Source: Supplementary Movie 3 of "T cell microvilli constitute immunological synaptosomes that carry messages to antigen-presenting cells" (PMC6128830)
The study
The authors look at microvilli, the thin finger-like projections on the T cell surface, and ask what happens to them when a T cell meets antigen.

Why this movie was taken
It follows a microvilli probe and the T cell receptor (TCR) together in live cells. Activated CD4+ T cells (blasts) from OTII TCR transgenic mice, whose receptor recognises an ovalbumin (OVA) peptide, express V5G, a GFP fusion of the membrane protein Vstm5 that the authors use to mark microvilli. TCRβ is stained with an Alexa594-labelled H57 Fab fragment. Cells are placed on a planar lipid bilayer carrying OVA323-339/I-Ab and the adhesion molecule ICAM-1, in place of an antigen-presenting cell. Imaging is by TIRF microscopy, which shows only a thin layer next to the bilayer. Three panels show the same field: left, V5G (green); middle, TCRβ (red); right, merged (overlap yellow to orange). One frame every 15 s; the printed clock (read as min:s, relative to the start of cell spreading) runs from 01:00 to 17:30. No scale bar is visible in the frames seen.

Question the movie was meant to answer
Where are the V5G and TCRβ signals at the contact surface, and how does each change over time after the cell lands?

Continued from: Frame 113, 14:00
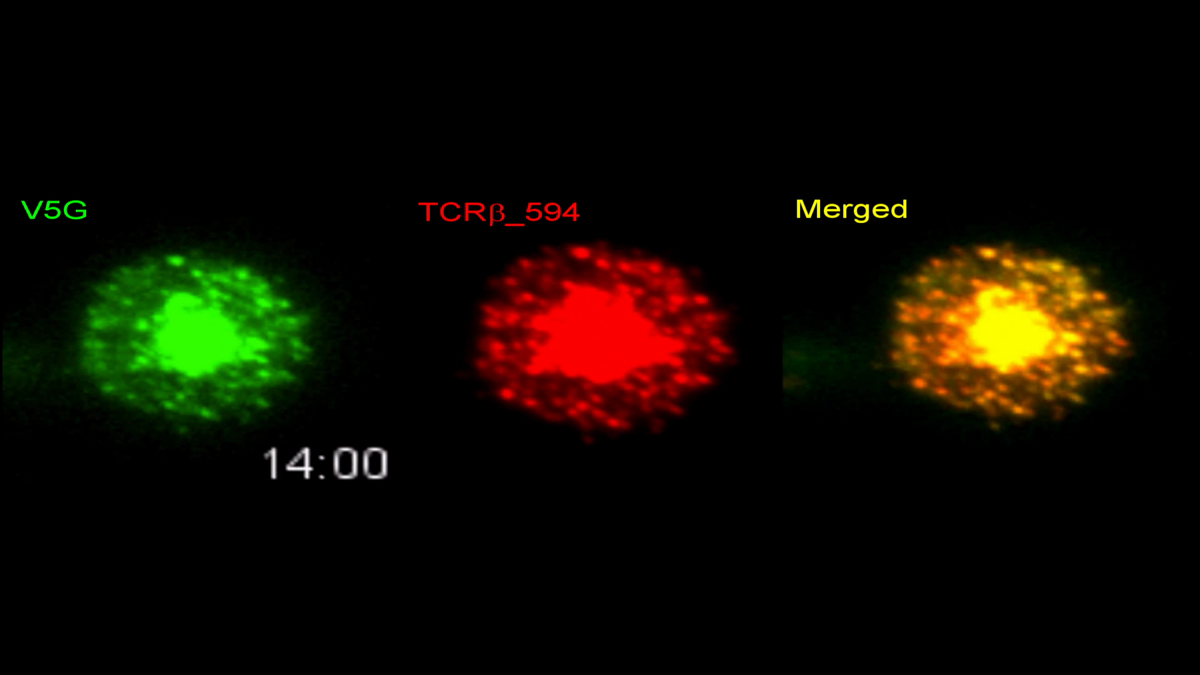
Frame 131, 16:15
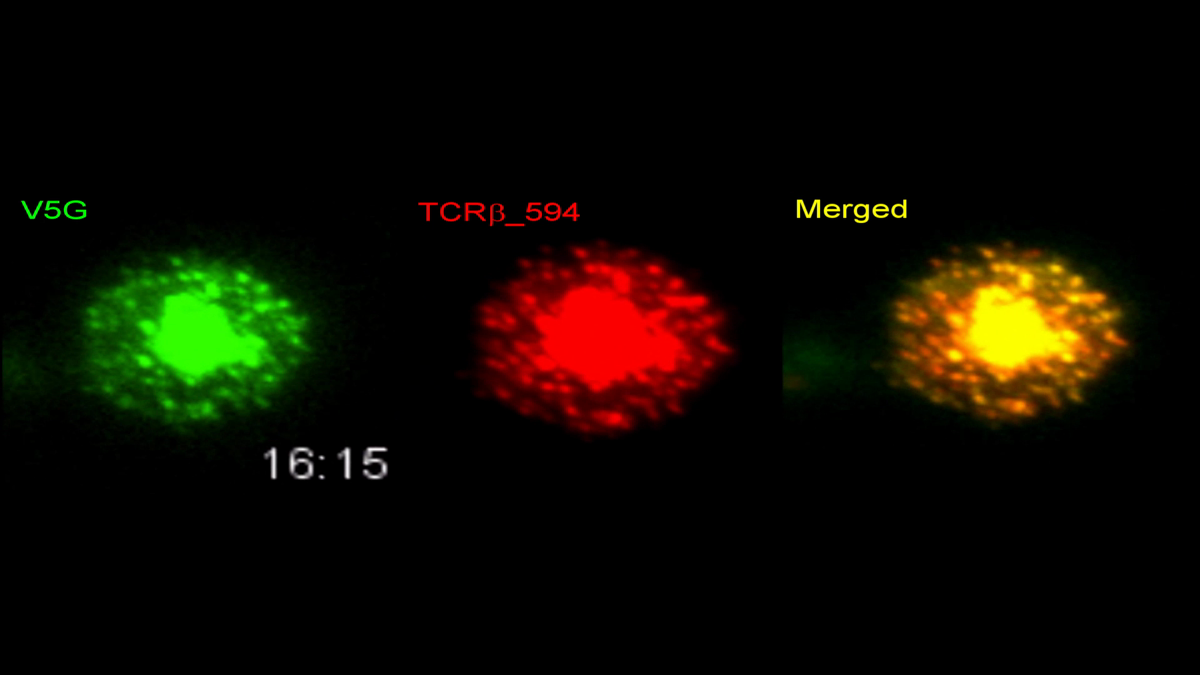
The T cell reshapes its cSMAC while still gathering membrane and receptor around it. The saturated TCRβ core keeps nearly the same area, but V5G, with more room to brighten, extends its core by about a fifth, including into one side that TCRβ already seemed to fill. On that side the two signals rise together between about 15:00 and 16:00, so this looks like shared delivery rather than V5G catching up with receptor; tighter apposition could also brighten both.

The angular TCRβ mass rounds up as its edges draw in. One corner narrows and by about 15:45 is a nearly separate round cluster, still beside the core at 16:15; V5G shows it as a distinct spot throughout, so it was probably packed against the core without merging. On another flank, loose puncta condense from about 14:45 into a compact body that approaches the core, probably gathered by actin flow or dynein.

The footprint barely changes and outer puncta carrying both markers persist. Inward movement of puncta continues but is now only about a third as fast as during core assembly. The markers still do not part.

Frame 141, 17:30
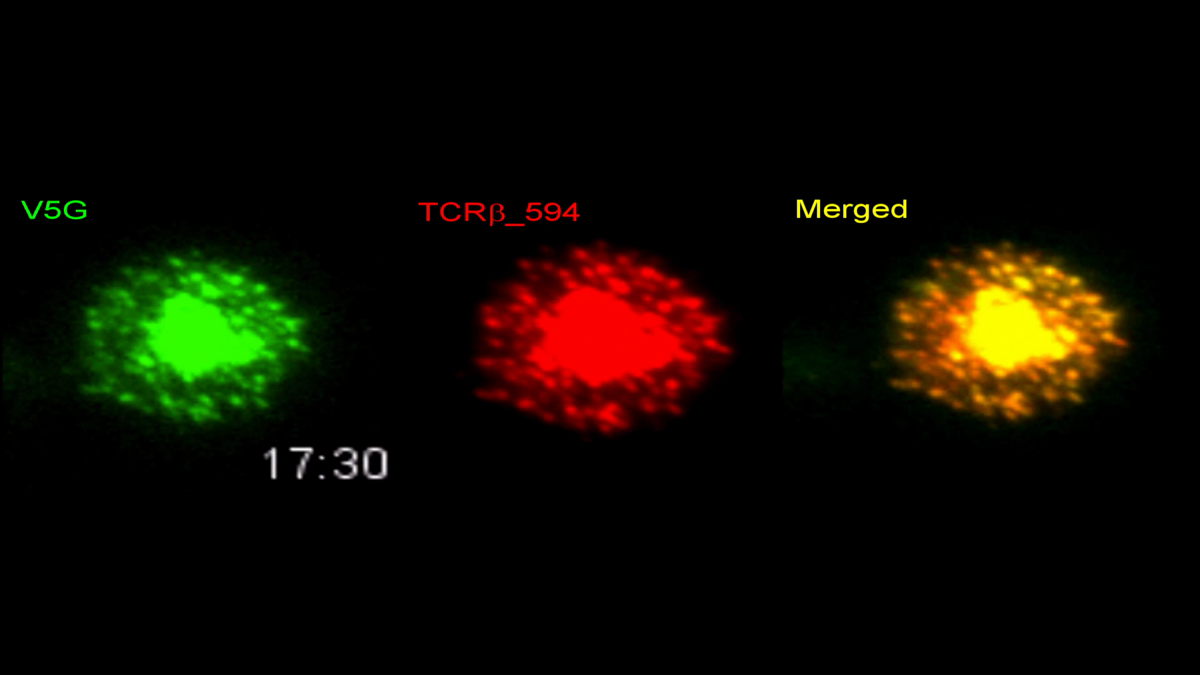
The T cell's cSMAC is now close to steady, changing mainly by tightening along one flank. A small TCRβ cluster there, set off from the core by a narrow gap, broadens its connection after about 17:00, and the gap nearly closes by 17:30. The uneven bulge beside it smooths into a tapered wedge, and V5G fills the same extension, so both markers again change together. Inward actin flow or dynein transport probably packs these clusters, though neither core grows measurably and saturation hides how much they still add. Puncta near the core now creep inward at only about 2% of the contact radius per minute, so delivery has slowed several-fold since the core was built.

Capture is not uniform: another cluster close to the core changes shape but remains distinct. A peripheral streak splits into two puncta by 16:30, so clusters can also separate or rearrange. The footprint holds its size and keeps many double-labelled puncta.

V5G and TCRβ therefore share early contacts, move inward at similar speeds, and end in a common centre, differing locally in proportion but never parting. TIRF alone cannot show whether this central microvillar membrane remains attached to the cell.

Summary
A T cell meets antigen by touching, spreading, and then gathering bound receptor into a central synapse. Before 01:00 this OTII cell probes the bilayer at shifting points, keeping some and losing others, and TCRβ clusters mostly coincide with V5G, as expected if receptor-bearing microvilli make first contact. It spreads by 02:00, doubles its footprint by 03:00 and peaks near 04:30 to 04:45, filling it with microclusters, probably through TCR- and LFA-1-driven actin polymerisation. Clusters around the anchored founders start to drift inward from about 02:30, while spreading continues. From 03:00 to 07:15 those midway to the edge move inward by roughly a tenth of the contact radius per minute and build a central mass of both markers. Actin flow and then dynein, known to move TCR in other T cells (PMC4923147), probably drive this. The footprint then draws in modestly while clusters pack against the core from several sides. Transport slows several-fold by 17:30, when the core is nearly steady, while double-labelled puncta persist outside it.

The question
V5G and TCRβ share sites throughout, though not in fixed proportion. Both mark the first contacts, then puncta across the footprint (about three quarters or more of the outer TCRβ puncta have a V5G partner), with V5G also forming a veil that is TCRβ-poor on one flank (02:00–05:00). Their puncta move inward at similar speeds and slow together, and both build a coincident centre between about 04:00 and 07:15 that lasts to 17:30. The separate V5G panel runs one frame, 15 s, ahead of the other two, so the markers must be compared in the merged panel. The movie answers location and timing clearly for this one cell. It answers only partly what happens to microvilli: TIRF resolves neither individual projections nor whether central membrane is still attached, and saturation hides late changes in amount and fine segregation. In related OTII cells migrating on the same kind of bilayer, V5G-bearing fragments are left behind (PMC10205730), but nothing here shows release.

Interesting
First, TCRβ seems to form a solid centre about two minutes before V5G, but the delay largely disappears when both are compared at equal puncta brightness. TCRβ simply saturates first, and V5G shows that its early solid patch may be packed, separate clusters. I am fairly sure of this down to about half a minute; unsaturated two-colour tracking would settle any shorter lag.

Second, on one flank V5G-rich membrane precedes TCRβ clusters (02:00–04:00), in one cluster by only about 15 s, and the veil later fades. The opposite side of the core stays relatively TCRβ-rich to the end. Spreading membrane may arrive first and collect receptor on finding ligand, but unequal illumination of the two colours could explain the lasting bias. A neutral membrane dye, swapped fluorophores and bilayers lacking OVA peptide would separate these.

Third, outer double-labelled puncta persist to 17:30 although those nearer the core keep moving in and those at the edge hardly move. From 09:30 to 11:45 their number even holds steady, so new clusters probably form as inner ones leave. I am moderately sure; single-cluster tracking at faster rates, photobleaching of the periphery, and actin or dynein inhibition would test it.

